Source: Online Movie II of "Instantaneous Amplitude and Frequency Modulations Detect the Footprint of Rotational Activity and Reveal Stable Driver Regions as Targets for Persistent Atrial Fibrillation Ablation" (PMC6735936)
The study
The authors test whether amplitude and frequency modulations in a single local signal can reveal nearby rotational activity during persistent AF, using sheep hearts, computer simulations, pigs and patients.

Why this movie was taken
It appears to illustrate how the signal at one location relates to rotor movement nearby. It is ex vivo optical mapping of the epicardial left atrial free wall in a Langendorff-perfused sheep heart with persistent AF, with a voltage-sensitive dye (Di-4-ANEPPS) and blebbistatin to stop contraction. Colours are the phase of the optical action potential (Hilbert transform), not raw voltage; the colour key is not given. White dots mark phase singularities, the pivoting points of rotation. The small square marks a selected pixel. Single panel; black is outside the analysed area. The clock runs from 4000 to 4733 ms, about 2 ms per frame. Original pixels are about 0.43–0.62 mm apart; there is no scale bar. The counter presumably refers to partial depolarizations at the marked pixel.

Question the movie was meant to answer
How do phase singularities move relative to the marked pixel, and does the partial depolarization count change with their position?

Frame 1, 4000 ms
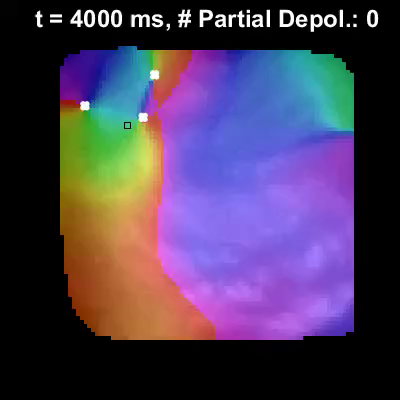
The atrial myocytes here form an electrically coupled sheet, the epicardial left atrial free wall. Normally, sodium-channel upstrokes pass from cell to cell through gap junctions as one orderly wave, and refractory tissue behind it prevents immediate re-entry. In persistent AF, waves can break and curl around their free ends. Di-4-ANEPPS reports membrane voltage, shown here as each site's place in its activation cycle, while blebbistatin prevents contraction from distorting the signal.

The atrium is already fibrillating, with several stages of the cycle present at once. All phases converge at three singularities clustered in one region. The one nearest the marked pixel has opposite handedness to each of the other two, as expected when broken waves form counter-rotating pairs, though one frame cannot show which way they turn or whether they persist. A long, steep phase boundary runs away from this cluster, probably an activation front; the larger territory beyond varies more gradually.

The marked pixel lies between two of the singularities, very close to one. In other work, cells near a rotor core often depolarize only partially, probably because the sharply curved wave supplies too little current. The count is still 0, so the movie can test whether partial depolarizations accumulate as singularities approach or pass.

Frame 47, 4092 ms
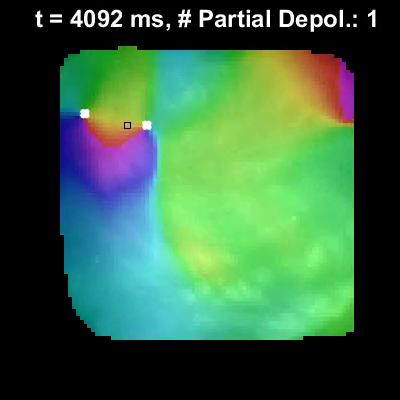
Two counter-rotating singularities now sustain a figure-of-eight pattern. The phase front sweeps clockwise around one and counterclockwise around the other, so both feed a wave through the tissue between them, across the marked pixel. The third singularity moved toward the edge and disappeared, probably drifting out of the mapped area.

The count rose to 1 at about 4078 ms, as the front crossed the pixel. The nearer singularity drifted level with the pixel but came no closer, so this single event fits partial depolarization beside a pivot without showing that approach triggered it. Probably the curved front near the pivot supplies too little current to recruit sodium channels fully; nearby block and electrotonic spread could also contribute.

Most of the larger territory also fired, between about 4008 and 4050 ms, chiefly from below and from the far edge. I correct my reading of the long steep boundary as an activation front: most of it stayed put while phases on both sides advanced, suggesting a line of block or slow conduction, functional or structural. The pixel completed roughly 60% of a cycle in 92 ms, implying a cycle near 150 ms.

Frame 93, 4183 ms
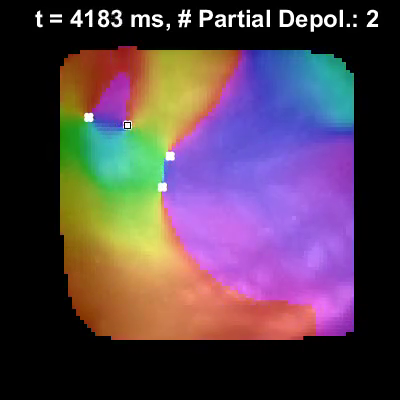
The figure-of-eight circuit persists while its right-hand pivot, the counterclockwise one, drifts onto the marked pixel. Its two arms swing outward around the singularities and converge above them, enclosing a wedge of later-activating tissue that leads back into the narrowing channel between the pivots. The count rises to 2 only late, at about 4169 ms, as that pivot closes to about one original pixel and the inner end of its outer arm reaches the marked site. This links partial depolarization to pivot proximity better than the first event did, but pivot and front arrive together, so their effects cannot be separated here. Probably the myocytes at the core receive too little current, or conflicting electrotonic current, for a full upstroke.

The front also advances into the larger territory, above and below the steep boundary, but its middle segment lags. This supports local block or very slow conduction there, with tissue at either end still conducting. Two new singularities bracket that segment. They may mark the broken ends of the wave, but in other work a phase jump across a block line also generates such points without a rotor [PMC8494009], so whether they become rotors remains open.

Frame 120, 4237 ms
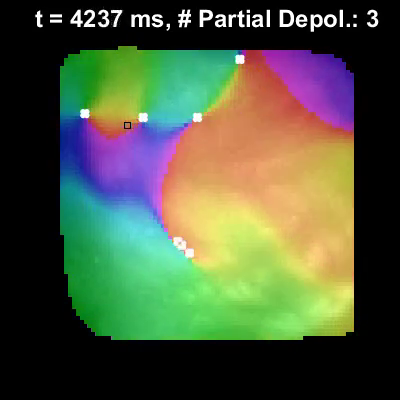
The figure-of-eight circuit completes its return. The two arms merge beyond the pivots, and the joint front passes back between them, crossing the marked pixel just before this frame. The count reaches 3 only at that crossing, after the counterclockwise pivot has drifted about four original pixels away (roughly 2–3 mm). Proximity plus front passage therefore explains this event better than direct overlap. Probably the myocytes in the narrow channel receive too little current, or have not recovered enough sodium channels, for a full upstroke.

In the larger territory, activation spreads from below and from the far edge, then halts against the steep boundary while the tissue beyond is still late in its cycle. That supports a line of block or very slow conduction. The singularities bracketing it slide apart along the line, and extra ones appear on it, so the extras most probably reflect the phase jump across the line. The lower of the original two is harder to dismiss: the front swings more than half a turn counterclockwise about it while it slides some 16 original pixels along the line, so it could also be the free end of a curling wave. No full turn is seen.

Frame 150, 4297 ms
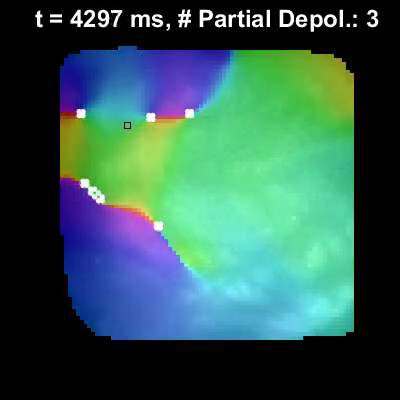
The figure-of-eight circuit has finished its shared leg and is splitting again. The front leaves the channel between the pivots and fills the wedge beyond, then its arms turn outward around both pivots. They now lie along the edge of the upper tissue, which is late in its cycle and nearing its next activation.

The front stops at the wedge's far edge, where the neighbouring tissue fired well before it. That tissue is probably still incompletely recovered, making this functional block, though very slow conduction would look similar. The middle of the old steep boundary fades once the wedge activates, so I correct that segment from a fixed barrier to a temporary timing mismatch. Singularities again appear in short-lived chains along the lines of phase mismatch, without organized rotation.

The count stays at 3 while the marked pixel moves on through its cycle, even though the counterclockwise pivot remains close for most of the interval before drifting slightly away. Pivot proximity alone therefore does not add counts; front passage still appears necessary.

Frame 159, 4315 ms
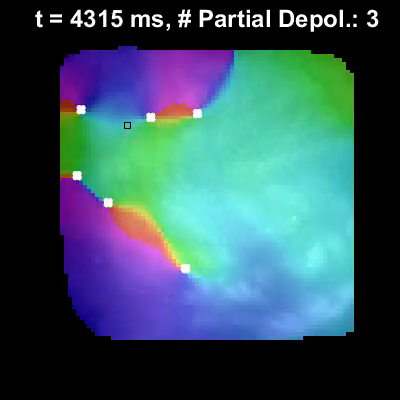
The figure-of-eight circuit begins another outward loop as its arms re-excite recovering tissue. Beyond the counterclockwise pivot, activation pushes from the boundary into the upper tissue, while a smaller front advances on the outer side of the clockwise pivot.

The wave also crosses the wedge's far edge: a narrow activation strip becomes a bulge in the lower tissue, so I revise the stopped front there to delayed conduction through part of the edge. That tissue had moved later in its cycle, so more sodium channels had probably recovered. The bulge spreads only a few original pixels (roughly 2 mm) in 18 ms, suggesting slow conduction. Singularities bracket its breakthrough; after brief splitting, the lower one lies farther along the edge. They now fit wave ends better, but show no full rotation.

The marked pixel continues through its cycle without a new front. The counterclockwise pivot stays about six original pixels away, and the count remains 3, again suggesting that proximity alone is insufficient.

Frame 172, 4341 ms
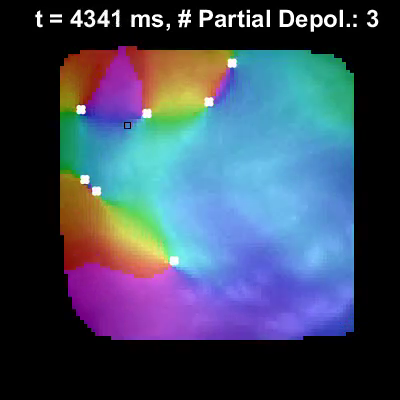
The figure-of-eight circuit repeats its outward loop: activation sweeps through the upper tissue, counterclockwise around one pivot and clockwise around the other. The two arms now almost meet, leaving a narrowing wedge still to fire between them. A similar wedge formed at 4183 ms, so the circuit repeats after about 158 ms, close to my earlier cycle estimate. Both pivots barely move.

The delayed breakthrough below also succeeds, but not alone. From about 4321 ms a second activation enters the lower tissue at the mapped edge, around the upper end of the mismatch line; the two join by about 4327 ms and their combined front invades much of that tissue. The remaining mismatch between the two entries shortens as its two singularities draw together. The lower singularity stays at the front's end while the front swings partly around it, but not yet through a full turn. Probably more sodium channels have recovered, restoring excitability.

The marked pixel advances later in its cycle without a new activation. Its count stays at 3 with a pivot still about six original pixels away, so the returning shared front will be the next test.

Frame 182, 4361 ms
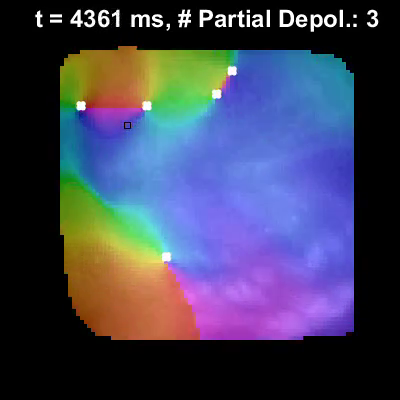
The figure-of-eight circuit enters its shared return leg: the two arms merge beyond the pivots, and the joint front moves back toward the channel between them. The front slows from several original pixels in the first 4 ms to about three (roughly 1.5 mm) in the last 10 ms, flattening between the pivots. The early speed is partly geometric, because two converging arms close a wedge quickly; incompletely recovered sodium channels probably add to the later slowing.

The marked pixel is later in its cycle but still ahead of the front, so the count of 3 does not yet test front passage. The counterclockwise pivot has drifted to about seven pixels away.

In the lower tissue, the mismatch's two singularities meet and cancel, leaving a continuous phase gradient. The remaining singularity anchors a front that swings counterclockwise by about a fifth of a turn, bringing the total since its breakthrough to somewhat over a third and strengthening the case for a new rotor, though a full turn is still unseen. The front beyond the counterclockwise pivot still does not invade the larger territory, which is late in its cycle; their mismatch shortens.

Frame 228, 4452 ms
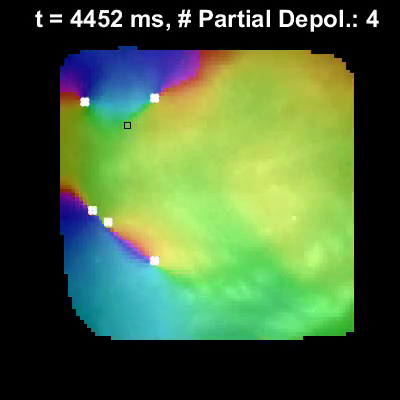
The figure-of-eight circuit completes another shared return leg, and the front squeezes slowly between the pivots and reaches the marked pixel at about 4384–4388 ms, as the count becomes 4. The previous counted passage was about 151 ms earlier, one cycle. The counterclockwise pivot is now about nine original pixels away, so I revise my emphasis on its closeness: front passage through the channel between pivots predicts this count better. Slowly recovering sodium channels or electrotonic loading could both weaken the upstroke there.

Beyond the channel, this front and one wheeling up from the lower tissue merge and activate most of the larger territory by 4422 ms. That spread looks too broad for one travelling wave; several arrivals in well-recovered tissue probably contribute. The upper-boundary singularities cancel.

The lower singularity's front swings counterclockwise roughly another half turn, then slows at the old mismatch line, where tissue beyond is mid-cycle and probably refractory. A new singularity pair appears on that line. Re-entry here is nearly a full turn, still incomplete. The upper arms start outward again.

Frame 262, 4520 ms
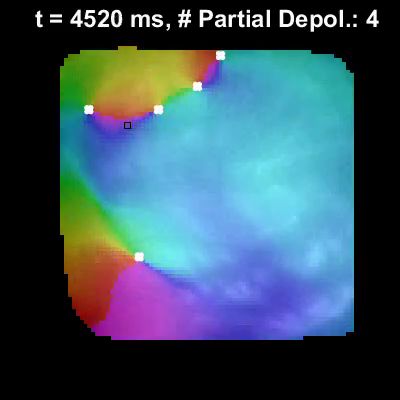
The figure-of-eight circuit repeats its shared return leg for another cycle. Its two arms close above the pivots by 4498 ms, and the joint front moves into the channel, covering about five original pixels in 10 ms, then three to four in the next 12 ms. This repeats the slowing seen before, probably because sodium channels there are incompletely recovered or the pivots draw off current. At 4520 ms the front has not quite reached the marked pixel, so the count of 4 is expected; a fifth should follow soon if front passage drives it.

The front in the lower tissue has now completed a turn: it regains its 4315 ms orientation by about 4490 ms and swings on, about 1.2 turns in all. Activation appears below the old mismatch line near the mapped edge, spreads down and swings counterclockwise around the persisting singularity, while the other pair cancels. A wave arriving from beyond the edge could look similar.

New singularities along the upper boundary flank a small front starting into the late-cycle larger territory, marking its broken ends but showing no rotation.

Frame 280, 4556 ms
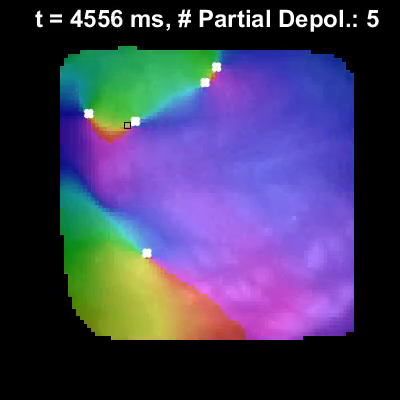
The figure-of-eight circuit pushes its joint front through the channel, and the count rises to 5 by 4532 ms as the front reaches the marked pixel, as predicted. The counterclockwise pivot is then about six original pixels away; it closes to about two without another count, so arrival of the front again times the event. No counted passage has yet occurred far from a pivot, so this does not rule out an effect of distance.

The pivots draw together, and the front between them narrows and bows forward, creeping about six pixels (roughly 3 mm) in 36 ms. Probably this small, convex front supplies too little current to the larger tissue ahead, beside incomplete sodium-channel recovery.

In the lower tissue, a broad front sweeps several times faster, swinging about 70° further counterclockwise around its singularity, which strengthens the case for re-entry.

The small front at the upper boundary barely advances as its singularities converge, so its invasion has stalled so far.

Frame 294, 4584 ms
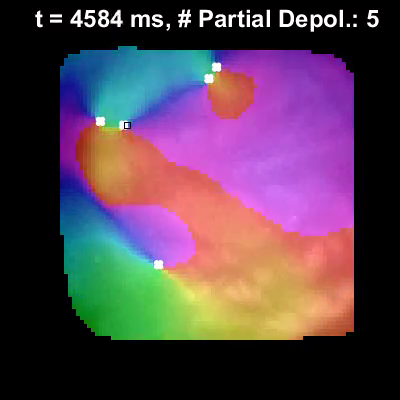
The joint front of the figure-of-eight circuit escapes its channel: after its slow creep it jumps about eight original pixels in 6 ms, widens, and merges with the lower rotor's front by 4584 ms. Probably the tissue ahead had recovered enough sodium channels to fire. The final joining spans too much tissue in 4 ms for ordinary conduction, so near-synchronous arrivals or the phase calculation probably contribute. A late-cycle pocket beside the lower singularity remains unexcited as that front swings further counterclockwise.

The two upper pivots draw together, halving their separation to about six pixels. The counterclockwise one crosses directly over the marked pixel around 4570–4574 ms, yet the count stays at 5. Overlap alone therefore does not add a count, which strengthens the front-passage reading. The pixel ends just outside the channel, so its next front may arrive differently.

The upper-boundary front was delayed, not blocked: it emerges past its narrow gap and grows to about twelve pixels across, probably once the source outweighed the surrounding electrical load.

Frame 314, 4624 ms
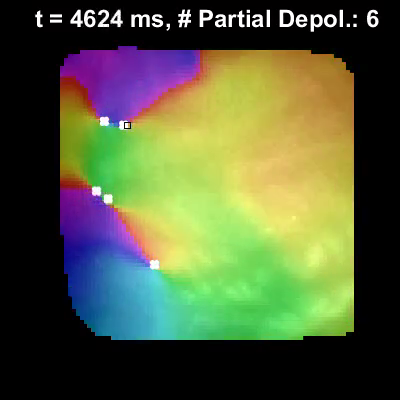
The figure-of-eight circuit delivers a second wave to the marked pixel, this time around the outside of the counterclockwise pivot. Because that pivot had crossed the pixel, the site now lies in the outer arm's path. The arm draws in toward the pixel and reaches it around 4604 ms, when the count becomes 6 with the pivot about two pixels away. That is only about 72 ms after count 5, half the usual cycle, so I correct the idea that channel passage alone drives counts. Pivot drift probably split one cycle into two weak depolarizations, coupling amplitude and frequency changes.

The remaining late-cycle territory fires by about 4604 ms as several fronts merge, again too broadly for simple conduction; the upper-boundary singularities cancel. The arms turn outward once more.

The lower front swings counterclockwise and stalls at the old mismatch line, where a new singularity pair appears, as around 4452 ms. It has regained that orientation about 170 ms later, so its swing since the 4315 ms breakthrough now approaches two turns, although edge entry remains possible.

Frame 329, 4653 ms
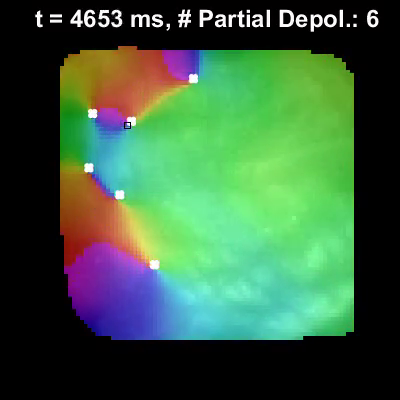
The figure-of-eight circuit re-excites the upper tissue, but its arms share the work unequally. The clockwise pivot's arm sweeps across most of it, while the counterclockwise arm barely advances. They merge by 4643 ms, and the joint front heads slowly back toward the channel, about three original pixels in 10 ms, probably because sodium channels there are incompletely recovered. One late-cycle pocket remains at the upper edge, beside a new singularity.

The pivots separate from about five to ten pixels. The counterclockwise one recrosses the marked pixel around 4633 ms without adding a count, again showing overlap alone is insufficient. The pixel now lies back on the channel side, late in its cycle, so the joint front should reach it next.

In the lower tissue, activation enters from above near the mapped edge, around one end of the mismatch line, and merges with delayed activation crossing farther along the line. I therefore soften the claim of a self-sustaining lower rotor: these inputs may help drive its apparent rotation.

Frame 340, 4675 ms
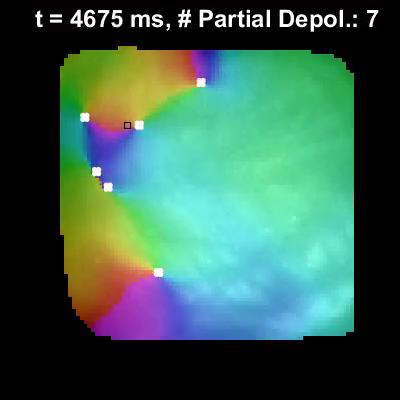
The figure-of-eight circuit sends its joint front back through the channel, and the count rises to 7 by 4675 ms, just after the front crosses the marked pixel at about 4667–4671 ms, as predicted. The counterclockwise pivot lies about two to three original pixels away. Counts 5, 6 and 7 are thus roughly 70 ms apart, with one full circuit between 5 and 7. This strengthens the idea that the wandering pivot exposed the pixel first to the outer arm, then to the shared front. Closely spaced activations would leave less time for sodium-channel recovery, probably weakening the upstrokes, although the count alone shows no amplitude.

The front advances only about six pixels (roughly 3 mm) in 22 ms, even as the pivots spread to about fourteen pixels apart, so a narrow gap cannot be the only cause of slowing. The late-cycle pocket at the upper edge is nearly consumed. In the lower tissue, the front swings about 50° further counterclockwise around its singularity, while the mismatch-line pair converges to about half its former separation.

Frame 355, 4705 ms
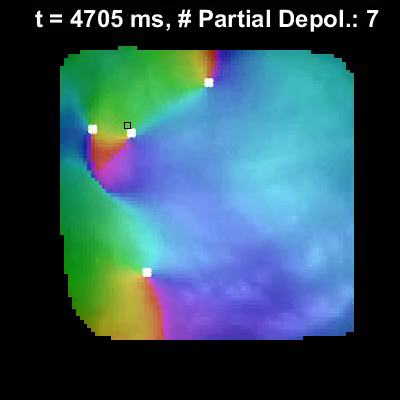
The figure-of-eight circuit drives its joint front on from the marked pixel, but unevenly. Beside the counterclockwise pivot the front barely moves, while the side near the clockwise pivot runs ahead in the last few milliseconds, about ten original pixels in 30 ms overall, leaving the front oblique. Probably the tissue near the counterclockwise pivot supplies too little current, or its sodium channels are less recovered. The pivots draw together from about fourteen to ten pixels, resembling 4556 ms, one cycle earlier.

The counterclockwise pivot stays two to three pixels from the marked site, which advances without a new front; the count remains 7, again showing that closeness alone adds nothing.

The mismatch-line pair cancels by 4685 ms, though a steep phase step persists, so those singularities were not rotors. The lower front swings about 65° counterclockwise, mostly in the first 10 ms, then slows before the late-cycle larger territory. The small upper-edge front creeps about five pixels toward that territory; both probably await fuller recovery.

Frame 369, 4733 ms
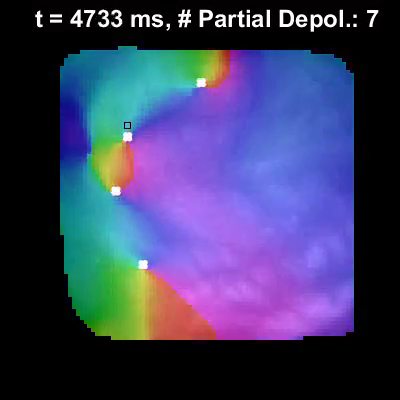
The figure-of-eight circuit replaces its clockwise pivot. As the joint front meets tissue that fired earlier, a brief chain of singularities forms along the phase mismatch at about 4709 ms. By 4711 ms one pair remains: one member closes on the old clockwise pivot and both vanish by 4729 ms, while the other survives about 16 original pixels (roughly 8 mm) away. Matching signs make it the old pivot's successor, so I correct my view that such pairs are only transient, though it has not yet shown rotation. Probably block at the refractory edge shifts the wave's free end.

The front now faces the larger territory but advances only a few pixels. The lower front stalls until about 4723 ms, then jumps roughly ten pixels in the last 4 ms, probably into recovered or already depolarizing tissue. The upper-edge front begins curling around its singularity.

The marked pixel, three pixels from the counterclockwise pivot, meets no new front; the count stays 7. Across the movie, all seven counts accompany front arrivals, with the pivot about one to nine original pixels away and pivot crossings changing their timing. No front arrival here went uncounted, so the movie offers no ordinary activation for comparison, and specificity for nearby rotation remains untested.

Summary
Coupled atrial myocytes sustain AF here through re-entry: a broken wave curls around its free ends and re-excites tissue once its sodium channels have recovered. Two counter-rotating pivots form a figure-of-eight by 4092 ms. Its arms swing outward, merge, and return as a joint front between the pivots, repeating about every 140–160 ms. The front creeps through this channel, then (around 4410 and 4584 ms) merges with a wave coming up from the lower tissue that activates much of the larger territory.

Below, a phase mismatch line delays or blocks activation. A front breaks across it from 4315 ms and swings counterclockwise around a lower singularity nearly two and a half times by the end, at about 170 ms per turn. Waves entering at the mapped edge, around the end of the line, join it each cycle and may help drive it. Most other singularities along the line are short-lived and do not anchor rotation.

The counterclockwise pivot wanders: it sits on the marked pixel around 4180 ms, retreats to about nine original pixels by 4384 ms, then crosses it around 4570 and 4633 ms. By 4729 ms the clockwise pivot has been replaced by one about 8 mm away.

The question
The movie answers partly. The singularities drift toward, across and away from the marked pixel, and the timing of counts changes with them. With the counterclockwise pivot several pixels away, counts come about once per circuit: 3 (4233 ms), 4 (4384) and 5 (4532). When it wanders across the pixel, counts come roughly 60–90 ms apart, because the outer arm and the joint front each reach the pixel: 1, 2 and 3 (4078, 4169, 4233 ms), then 5, 6 and 7 (4532, 4604, 4675 ms). Position alone adds nothing: the crossings at 4570 and 4633 ms add no count. All seven front arrivals at this pixel were counted, so no uncounted activation shows what an ordinary one looks like here. Phase hides amplitude, and only one pixel is counted, so specificity for nearby rotors remains untested.

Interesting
1. The lower mismatch line reforms in nearly the same place (4297, 4452, 4624 ms), yet activation sometimes crosses it. It could be functional block anchored by fibrosis, fibre direction or weak coupling. In rabbit ventricular tachycardia, nearly all detected singularities lay on such phase defect lines, which outlived them [PMC8494009]. Recurrence: confident; cause: uncertain. Pace across it at several rates, then examine collagen, fibres and connexins there.

2. The joint front creeps about 3 mm in 36 ms (by 4556 ms), then jumps roughly 4 mm in 6 ms. A small convex front may supply too little current until the tissue ahead recovers. Slowing: fairly confident; mechanism: moderate, because the jump may include separate arrivals. Map raw voltage and vary excitability or pivot spacing in simulations.

3. The clockwise pivot is replaced when a new pair forms and one member annihilates it (4709–4729 ms). Re-entry might therefore move by jumps as well as drift, complicating ablation targeting. Replacement: fairly confident; sustained rotation: unknown, as the movie ends. Track longer recordings, checking singularities against raw activation times.

